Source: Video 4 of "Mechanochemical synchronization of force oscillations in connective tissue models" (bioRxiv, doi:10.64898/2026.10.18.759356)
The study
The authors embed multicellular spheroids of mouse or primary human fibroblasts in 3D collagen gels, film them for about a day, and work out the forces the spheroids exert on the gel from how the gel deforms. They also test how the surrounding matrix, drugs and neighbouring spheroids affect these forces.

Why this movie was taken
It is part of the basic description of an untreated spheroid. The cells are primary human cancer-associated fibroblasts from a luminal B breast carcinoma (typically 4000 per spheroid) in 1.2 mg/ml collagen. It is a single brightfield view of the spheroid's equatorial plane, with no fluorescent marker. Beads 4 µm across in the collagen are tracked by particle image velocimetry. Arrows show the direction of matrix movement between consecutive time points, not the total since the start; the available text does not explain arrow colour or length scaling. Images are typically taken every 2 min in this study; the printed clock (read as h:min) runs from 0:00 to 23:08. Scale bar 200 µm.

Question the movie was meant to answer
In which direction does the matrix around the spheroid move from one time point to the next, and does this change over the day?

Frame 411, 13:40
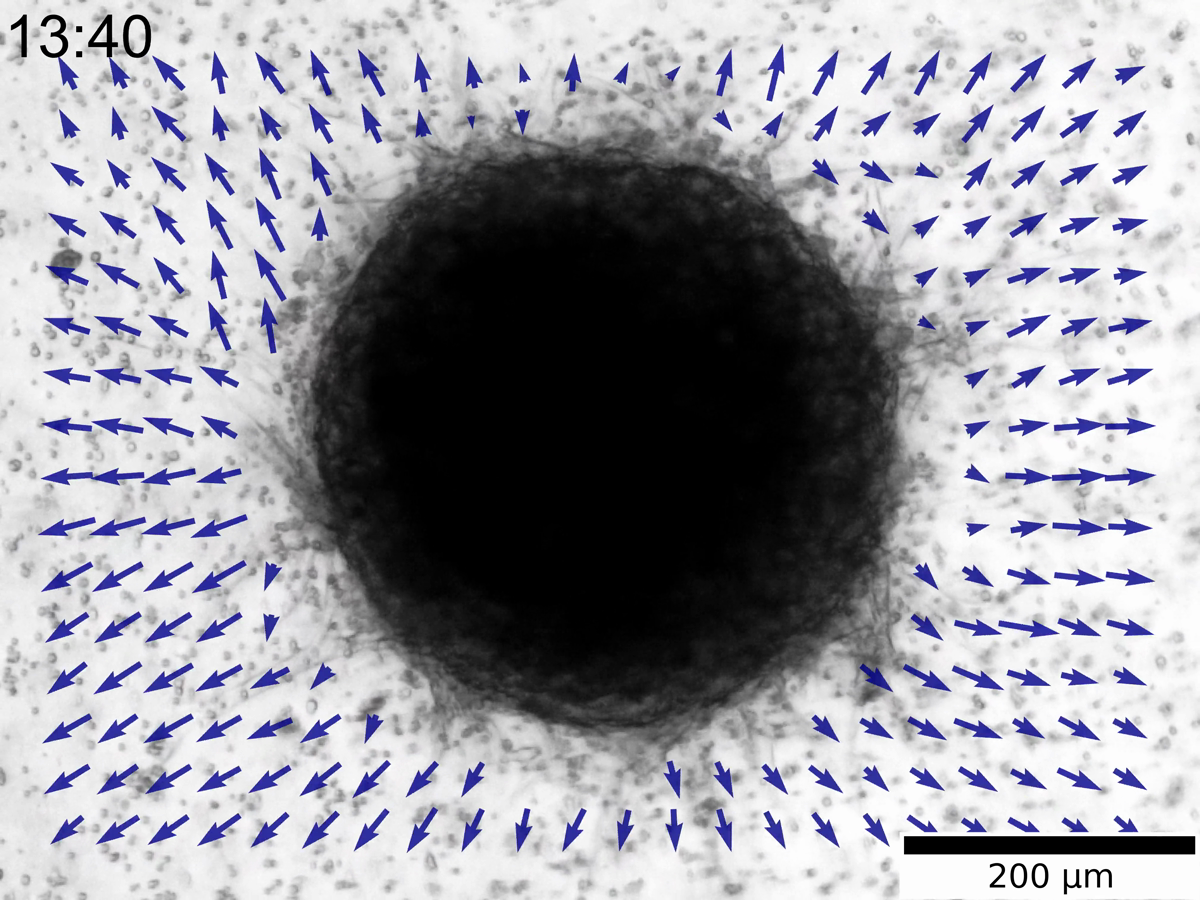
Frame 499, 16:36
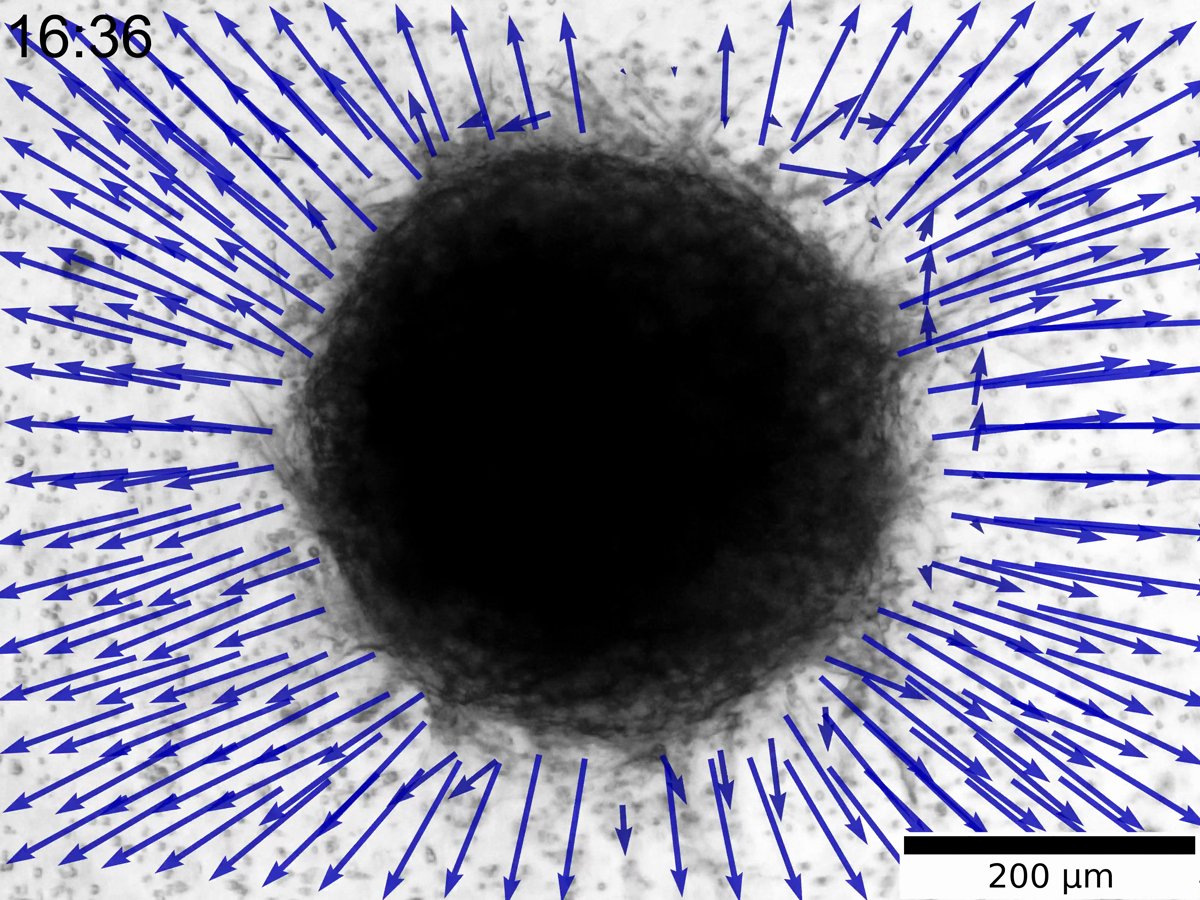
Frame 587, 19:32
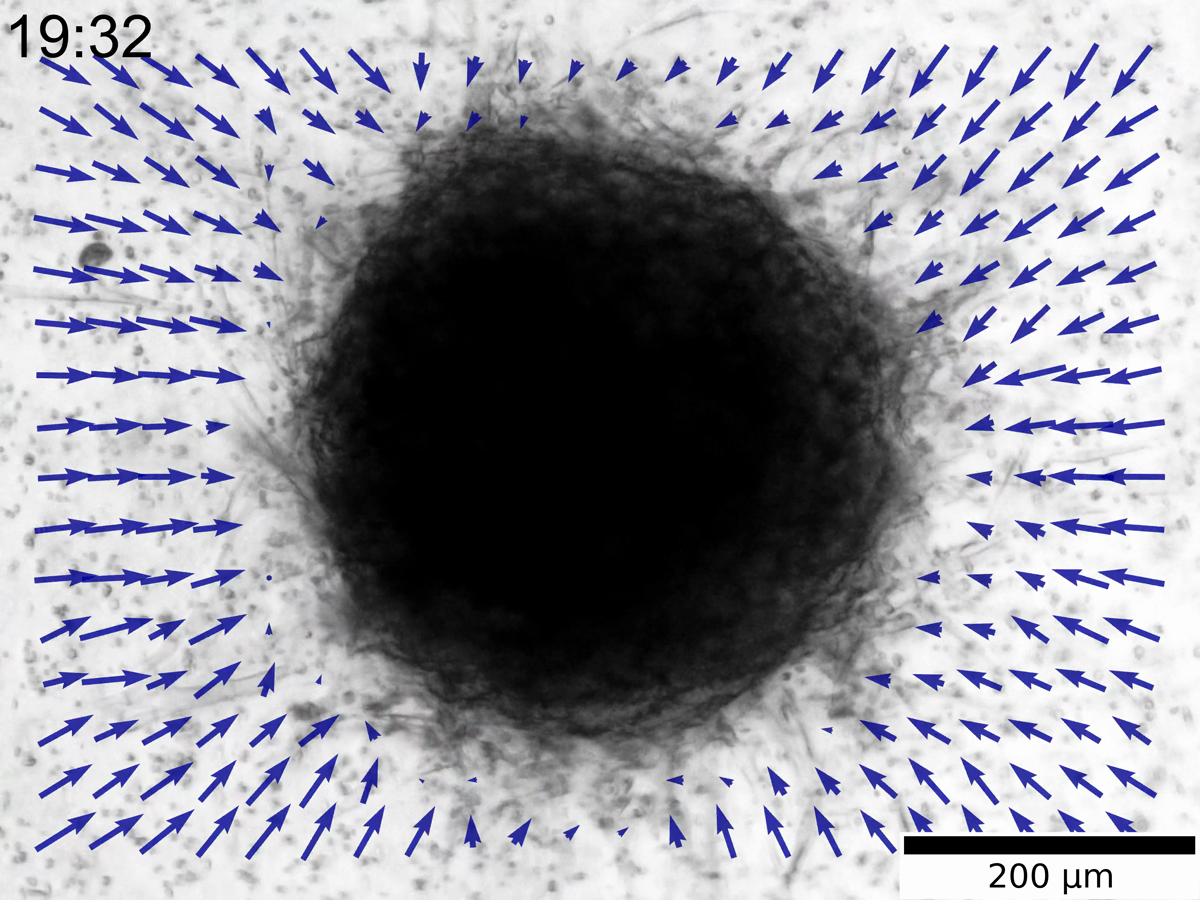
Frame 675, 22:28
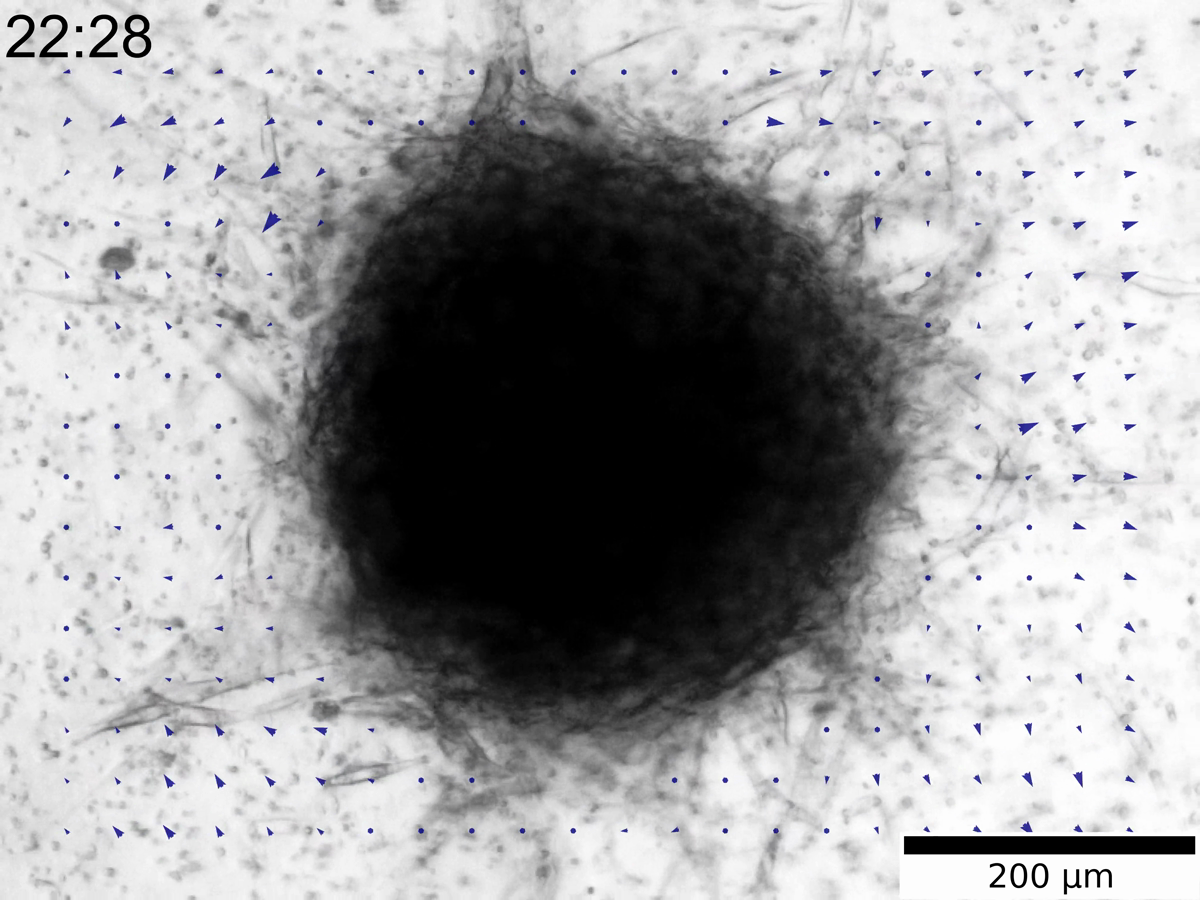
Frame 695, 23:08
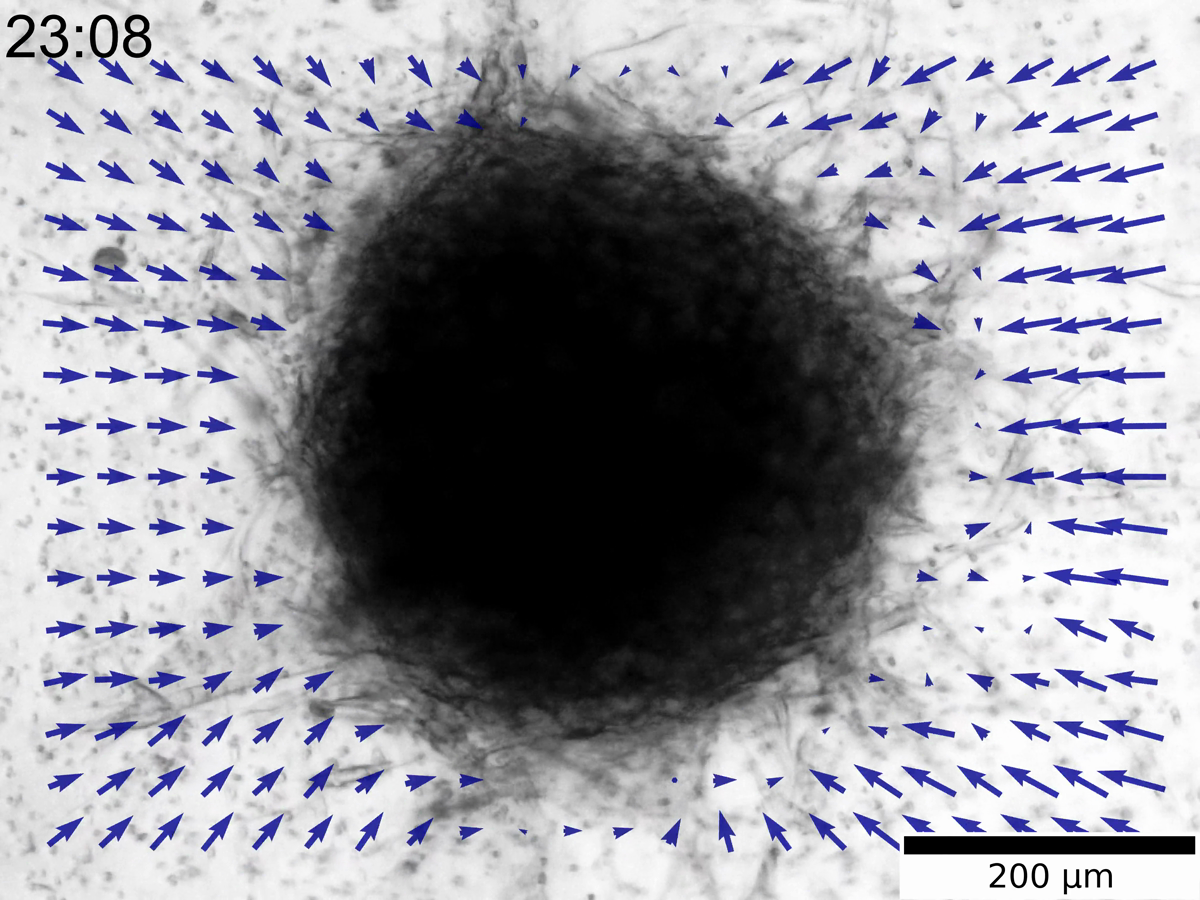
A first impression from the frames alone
A release begins on one flank before the rest of the gel: possible local initiation site. Seen: at 21:08 the lower-right collagen already moves clearly outward and the upper gel moves slightly outward, while the left flank is nearly still. My notes place the gel-wide step at 21:12. The first reversal also began on one flank (2:28) before all sides followed (2:32). Inference: a release may start in a local group of cells and cross the aggregate within minutes, which would favour a travelling signal over a global cue. The time sampling catches this only by chance, so most events look simultaneous.

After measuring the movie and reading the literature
Gel release starts slightly earlier on one side
In some of the brief moments when this ball of fibroblasts lets go of the collagen around it, one side of the gel starts to move out slightly before the rest, which fits the mechanical waves that the authors themselves describe.

The spheroid pulls steadily on the collagen and, roughly every half hour, lets go for a few minutes. The first reader saw one release begin on the lower right at 21:08 and suggested a local start that spreads.

The test that this idea most needs cannot be run here: whether delay grows with distance around the rim. Decoded frames are 4 min apart. What can be seen is a lead on one side.

That lead is there, with corrections. At 21:08 the right, upper-right and lower-right arrows are about twice as long as the left ones (19-21 against 10 screen px). The lower-right block departs from a symmetric field by more than the 99th percentile of quiet frames, though it was picked after seeing it. The whole-field asymmetry of this frame is only at the 89th percentile. Bead tracking with arrows masked agrees: 0.5 px net outward on the right, 0.1 px or less on the left. The left therefore lags, and only 6-8% of the release is done. The largest step probably falls at 21:10, in a frame not decoded. The earlier example at 2:28, led by the left, is also there.

Of 16 releases caught at onset, 10 are clearly one-sided and 6 are not. The clearest is 21:36, with 45% of the release complete on the right and 19% on the left. Stage drift does not explain this, nor does a fixed bias, since the leading side varies.

Larger spheroids filmed every minute show the spread directly: 20 of 21, 27 of 30 and 32 of 34 pulses have a smooth delay around the rim, with a median of 0.7, 1.9 and 3.2 min at 16000, 32000 and 64000 cells. SI Video 16 is the same recording as the 64000-cell panel, so it is not a further case.

The source paper already reports mechanical waves around spheroids, with fitted origins, speeds and calcium waves. Its 4000-cell speeds imply well under a minute to cross this spheroid (inference). An earlier paper called the twitches synchronized and suspected a fast signal. So the finding is a known effect seen at the edge of the time resolution. Its cause, and any starting group of cells, are untested.

One thing is left over. At 64000 cells the leading side persists over runs of pulses and then moves; this is weaker at 32000 and 16000 cells and not significant in this movie. I did not find it discussed in the passages read. Filming 4000-cell spheroids at 10 s steps, with onset mapped by angle, would test it.

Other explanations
1. Stage drift as a uniform translation: about 3%. For: raw jitter of 0.8 px. Against: the drawn arrows hold almost none, and removing it leaves the pattern.
2. Noise or uneven tracking: about 15% for frame 635, about 2% for 649. For: 89th percentile harmonic; top and bottom sectors poorly sampled. Against: about 30 neighbouring arrows agree; block deviation above the quiet 99th percentile; beads agree.
3. Simultaneous release, larger on one side: about 10%. For: the lead is only 0.3-0.5 px. Against: the completed fraction differs by sector too.
4. A lower-right strand letting go by itself just before the release: about 15%. For: the tangential direction of that block. Against: the right and upper right move too, and the next two testable onsets lead from the right.
5. A global cue with no propagation: about 5% for the system. Against: sloping bands in larger spheroids.

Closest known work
PMC13738475 (source preprint, opened by DOI, passages): reports and measures release waves around such spheroids, with a fitted origin. Left as new: only these particular frames, and whether the leading side repeats.
PMC7192581 (opened, passages): twitches in 4000-cell luminal B spheroids, called synchronized across the whole spheroid, with a 'fast-moving signal' suggested; no onset differences in the passages read.
PMC3653915 and PMC10027448 (search openings only, not opened): calcium-linked contraction cycles in myofibroblasts; wave-initiator cells in beta-cell networks.

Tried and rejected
- First two arrow-direction rules reversed some arrows; fixed in a check, earlier kymograph not used.
- Arrows over about 75 px merge; those frames were left out of the onset analysis.
- Stage drift: rejected.
- A fixed leading side all day: not supported (Rayleigh p 0.98).
- SI Video 1 as replicate: too noisy.
- SI Videos 16 and 17 measured from their colour maps, not beads; they are not independent, sharing one spheroid.
- My first count of 6 pulses for one SI Video 16 run was wrong; it is 5.
- SI Video 18 and a finer-time 4000-cell movie were not opened.

